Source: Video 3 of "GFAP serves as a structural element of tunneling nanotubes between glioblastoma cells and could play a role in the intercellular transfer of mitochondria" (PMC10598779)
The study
The authors culture human U87 MG glioma cells and examine tunneling nanotubes, thin membrane bridges between distant cells that are detached from the substrate. They study the cytoskeleton of these bridges, their relation to mitochondria, and the effect of cell stress, including the pro-apoptotic drug staurosporine.

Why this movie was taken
It is the untreated control for a comparison with staurosporine-treated cells. Living cells were stained with MitoTracker Red CMXRos (red, mitochondria) and CellMask Green Actin (F-actin); no green is visible in this file. Wide-field fluorescence time-lapse, 20× or 40×; one small panel, probably an enlarged region. The methods give one image every 5–7 s for mitochondria, but the interval for this file is not stated. No clock or scale bar is visible.

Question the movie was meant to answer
How does the mitochondrial signal behave over time in and between untreated glioma cells?

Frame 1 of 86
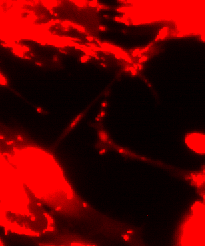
These U87 MG glioma cells are linked by thin processes, some of which may be tunneling nanotubes: membrane bridges on an actin core, sometimes with microtubules, that hang free of the substrate. Mitochondria accumulate MitoTracker CMXRos according to their membrane potential, and the dye then binds their proteins covalently and stays [PMC11083894], so the signal reports where mitochondria are and that they were energised when loaded. In other cells, kinesin and dynein haul mitochondria along microtubules and myosins move or anchor them on actin. The paper's staurosporine movie shows this same recording, so whether these cells are untreated or stressed is open; the frames can still show how mitochondria behave in and between them.

At the start, the cell bodies hold so many mitochondria that their signal saturates, while the processes carry only a few. Mitochondria pack into the tapering arms of two upper cells where these meet. From that junction a straight, thin bridge runs to the large cell below, with one elongated mitochondrion, or several in a row, lodged mid-span; a short process from the same junction carries two. Another cell extends a longer process with scattered mitochondria and a swollen, branched end. Above that end, a chain of puncta lies in a faint thread that seems to touch the bridge, so three cells may share this connection. The faint signal along the bridges is probably dye in cytoplasm or membrane. One frame cannot show whether any mitochondrion is moving, whether the bridge is open at both ends, or whether it is off the substrate.

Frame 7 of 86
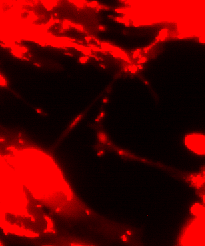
Individual mitochondria are moving independently in these processes, so transport is selective. In the chain of puncta, the uppermost one creeps toward the junction of the two upper cells, mostly in the later frames, and the gap to the puncta behind it widens. In the short process hanging from that junction, the outer of two mitochondria travels back toward the cell arms until it reaches the nearly stationary inner one, and by the end they look like a single spot; close overlap or fusion would both fit. Along the lower cell's edge, another shifts outward, pauses, then moves on. Motors on microtubules would probably explain such stop-and-go motion, but neither tracks nor motors are visible here.

The mitochondrion in the straight bridge barely moves, as do those in the shaft of the longer process. It may be docked, wedged in the narrow tube, or pausing, so the bridge shows occupancy but no transfer yet. The branched end shifts slightly with its mitochondria, so their displacement there probably reflects the process moving. Their signal does not visibly fade, giving no hint of dye loss.

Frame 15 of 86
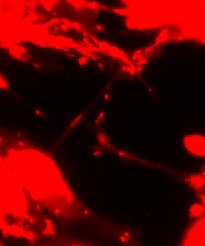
Mitochondria can reverse within one process, so an outward run here need not become delivery. In the short process below the junction of the upper cells, the spot formed where two mitochondria met turns outward and leaves nothing behind, so the two probably travel together. It covers most of its outward distance early, slows short of the tip, then drops back partway. Opposing kinesin and dynein on the same organelle would probably explain this; slight bending of the process could add some displacement but hardly accounts for the whole excursion.

The leading punctum keeps creeping toward the junction while the pair behind it stays put, which argues against the whole chain being dragged along. At the branched end, one mitochondrion slides outward, away from the nearly stationary swelling, so process movement alone does not explain it.

Beside the root of the longer process, a bright cell body draws back and loses about a quarter of its saturated area in view, leaving a rounded lobe joined only by a narrowing neck. Retraction, rounding or migration out of view would all fit. The straight bridge still holds its mitochondrion mid-span, favouring docking or wedging over a brief pause, and no mitochondrion visibly crosses between cells.

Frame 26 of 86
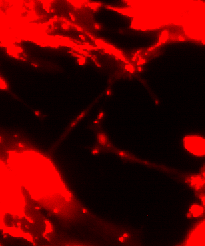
A mitochondrion can be carried to the end of a process without being handed on. In the short process below the junction, the spot that had dropped back heads outward again, quickly at first, then almost stalling before a second step takes it to the visible tip, where it stays. Motors intermittently engaging a microtubule would probably explain this; there is no visible recipient cell there. In the first upper cell's arm, meanwhile, a small mitochondrion leaves the cluster at the junction and runs the other way, toward its cell body, while the cluster itself stays.

The leading punctum advances a little more, then nearly stops where the bridge meets the thread rising from the pair behind it. The bridge, straight until now, bends there, and the faint sheet at its upper root broadens. Probably the membranes are remodelling under tension, or the two threads are being drawn together, so some of the punctum's creep may be movement of the attachment itself rather than transport alone. Other U87 cells have been seen joined through such nanotube junctions [PMC10931022].

The mid-span signal in the bridge now resolves into two segments as the upper one edges toward the junction and the lower one holds. Two neighbouring mitochondria separating or one stretching would both fit; fission is not established, and neither segment leaves the bridge. The cell beside the root of the longer process draws back further, and its rounded lobe becomes separate.

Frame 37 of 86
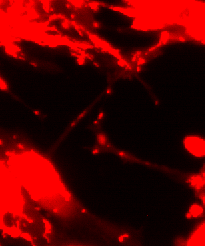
Mitochondria at the junction of the two upper cells now pull back from it. The dense cluster at the tip of one arm moves steadily toward its own cell body, leaving a thinner trail of mitochondria at the tip. The neighbouring cell's mitochondria there hardly shift, so whole-field drift cannot explain it. Net minus-end transport by dynein would fit, but contraction of the arm could contribute, since a beaded strand farther back also draws in slightly.

The bridge's upper root meanwhile opens from a broad sheet into a fork, one limb rising toward the arm and the other running to the junction, with the nearly stalled punctum where they meet. Probably the membrane between two attachments is thinning under tension, which supports remodelling here. At the bridge's other end, the lower cell's edge recedes slightly, so the tube between that cell and the lower cargo segment lengthens a little.

The bridge's lower segment holds its place while the upper one edges only slightly farther from it, and the mitochondrion at the short process's tip remains parked. Mitochondria are thus mobile within a cell while the bridge's cargo hardly moves; no transfer is visible.

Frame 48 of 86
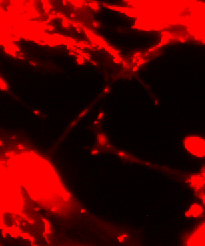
The first cell keeps withdrawing mitochondria from the junction while its neighbour moves some toward it. The dense cluster near the first arm's tip slips farther toward its own cell body. Over the same interval, a mitochondrion at the neighbour's tip moves closer to the junction, mostly in the first half, then only creeps. Opposite motion at one contact argues for separate transport in each cell, although arm retraction may add to the withdrawal. The membrane boundary is unresolved, so this is an approach rather than a transfer.

The leading punctum nearly sits still, then shifts late, sideways toward the first cell rather than along the bridge, as the bend there straightens into the limb reaching the junction. It is probably carried by its attachment as tension redistributes, not hauled by motors.

Within the bridge, the upper segment creeps closer to the junction while the lower one holds, so the gap between them widens by about a seventh. The two pieces therefore do not share one anchor. Slow transport of the upper piece or stretching of the tube between them would fit, and the movement is far too short to count as transfer. The mitochondrion at the short process's tip stays parked.

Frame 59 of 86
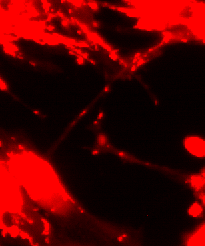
The lower cell now sends mitochondria outward along its edge while the first upper cell keeps drawing its own inward. In the lower cell, signal at the margin of the dense mass extends, mainly in the second half, into a thin streak pointing toward the mitochondrion lying farther out. That outer one lengthens back toward the streak and then resolves into two spots, the inner one fainter, narrowing the gap. Motor transport along microtubules near the edge, or stretching of a mitochondrion, would fit the streak; two neighbours parting or fission would fit the outer pair. Contact or fusion cannot be claimed.

In the first cell's arm, the dense cluster recedes farther from the junction, and a small side bump emerges from it, so its mitochondria are probably rearranging as well as being pulled back together. The neighbour's leading mitochondrion has stopped approaching and shifts very slightly back.

The bridge's two segments, the punctum at its upper end and the mitochondrion at the short process's tip all stay essentially put. The sideways shift of that punctum has therefore paused, consistent with its attachment holding for now. Redistribution remains within cells, with no visible transfer.

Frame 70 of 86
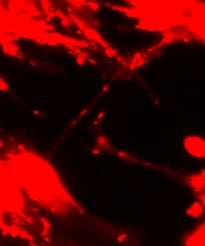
The first upper cell still draws its mitochondria away from the junction, and its attachment to the bridge now seems to follow. The dense cluster in its arm recedes further and separates more clearly from the sparse trail left at the tip. The bridge's upper punctum resumes its sideways shift, edging gradually the same way with the faint limb above it. The motion is small, but that shared direction favours membrane tension, perhaps from slight arm contraction, over motor transport of the punctum.

In the lower cell, the thin streak along the edge first fades and shortens slightly, then extends as a row of small beads that almost reaches the outer pair, making a nearly continuous file. This advance after a retreat fits reversible transport, and stretching remains possible; fusion cannot be resolved. The neighbour's leading mitochondrion also draws slightly back and blends with the one behind, through crowding or possibly fusion.

The bridge's two segments and the mitochondrion at the short process's tip remain nearly still, so docking or wedging looks long-lived, with no visible transfer.

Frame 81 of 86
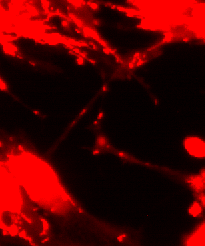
Mitochondria that had crowded together now spread apart, which makes the fusion I raised earlier less likely. In the first upper cell's arm, the withdrawal slows several-fold as the compact cluster loosens: its main part still slips toward the cell body, while a smaller piece lags on the junction side, so a purely passive pull by arm contraction would not account for all of it. Across the contact, the neighbour's leading mitochondrion becomes distinct again from the one behind and edges slightly toward the junction. In the lower cell, the streak no longer nearly meets the outer mitochondria, and a gap reopens. Brief, reversible motor-driven approaches would fit better than stable joining, though overlap within the limits of resolution could look similar.

The bridge's upper punctum still drifts slightly toward the first cell, supporting continued tension on its attachment. The bridge's two segments and the mitochondrion at the short process's tip remain parked, their signal little changed over this interval. These cells keep redistributing mitochondria internally, with no visible exchange.

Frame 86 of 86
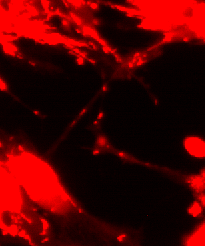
The cells come to a near standstill over these last frames, with no mitochondrial shift that clearly exceeds flicker. The first upper cell's loosened cluster, its neighbour's mitochondria at the junction and the lower cell's edge streak all nearly hold position, and the gap to the outer mitochondria stays open. The slow withdrawal has paused or continues too slowly to show over so few frames. The bridge's upper punctum also stays put, so tension on its attachment is, at least briefly, balanced.

The bridge's two segments are still mid-span, the lower where it began and the upper a short way nearer the junction, and the short process's mitochondrion is still at its tip. Such long stays while others moved and reversed suggest local docking or wedging rather than a general loss of motility. Mitochondria in the short process and the thread keep their MitoTracker signal, whereas the bridge's cargo ends at about half its starting signal, most of the loss being in the lower segment. That difference argues against uniform bleaching; loss or thinning of material or a slight change of height would fit. Because the dye stays bound, it cannot report membrane potential now. With the cells' treatment uncertain, the movie shows redistribution within cells and occupancy of a bridge, but no visible transfer between cells.

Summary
U87 MG cells move mitochondria within their own arms and processes, probably by opposing motors on microtubules, while some mitochondria stay held in thin tubes. Times are frame numbers; the 5–7 s interval given for mitochondria would make the movie roughly 7–10 minutes long, but the interval for this file is not stated and the supplement quotes minutes for two companion movies. In the short process below the upper cells' junction, two mitochondria meet by frame 7 and seem to travel on as one spot, which runs outward, drops back by frame 15 and parks at the tip by frame 26. A punctum leaves the pair behind it and creeps up to the bridge, nearly stopping by frame 26. The bridge bends there, and its upper root opens into a fork by frame 37, probably under tension. A cell beside the root of the longer process draws back, mostly by frame 26, leaving a separate rounded lobe. From soon after frame 26 the first upper cell withdraws its dense cluster from the junction, slowing after frame 70; its neighbour moves some mitochondria closer by frame 48. In the lower cell, a streak extends along the edge around frames 53–70, with one brief retreat, then a gap reopens. Motion nearly stops in frames 81–86. The bridge's cargo stays mid-span and resolves into two segments: the lower holds, while the upper creeps about a tenth of the span toward the junction, mostly between frames 15 and 59. The lower cell's edge meanwhile recedes, lengthening the tube at that end.

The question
The movie answers partly. Within cells, mitochondria are mobile, stop-and-go and reversible (frames 7–26), and they redistribute toward or away from a contact (frames 26–81). Between cells, mitochondria occupy the bridge mid-span in every frame, and one segment creeps, but none visibly crosses. The nearest approach is the punctum that reaches the bridge by about frame 26 along a thread from another cell's branched process; attachment movement may have carried it part of the way, and which cell owns each thread is unresolved. MitoTracker signal holds in several isolated mitochondria but falls to about half in the bridge's cargo, so the loss is local rather than uniform bleaching. It cannot be read as a fall in membrane potential, because the bound dye persists after potential is lost [PMC11083894]; loss of material, thinning or a slight change of height could explain it. Without visible actin or height information, tunneling-nanotube identity is unproven. The file supplied as the staurosporine movie shows this same recording frame for frame, so this movie cannot be assigned to untreated or treated cells, and the deposited pair cannot show a treatment effect.

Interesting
Mid-span cargo looks like one elongated signal at frame 1 and two segments by frame 26, whose gap then widens until about frame 59. This could be fission of a docked mitochondrion, separation of two neighbours or stretching of the tube. I am confident of the separation but not the mechanism. Super-resolution imaging with a photoactivatable matrix marker would test continuity, and inhibiting Drp1 would test fission.

A mitochondrion parks at the short process's tip before frame 26, and another stays near the end of a thin process from the cell at the far left. Parking could supply local ATP or reflect microtubules ending there. I am confident of the parking, but its function is a guess. Imaging microtubules and a local ATP sensor, then disrupting syntaphilin or Miro, would help.

The bridge becomes a three-way node where the thread and punctum meet it (frames 16–48), then shifts toward the first cell by frame 81. U87 nanotubes joined at such junctions have been described [PMC10931022]. Tension may be merging or zippering the membranes. I am moderately sure of the remodelling but unsure of fusion. Membrane labels of different colours in each cell, laser cutting and myosin II inhibition would separate these possibilities.

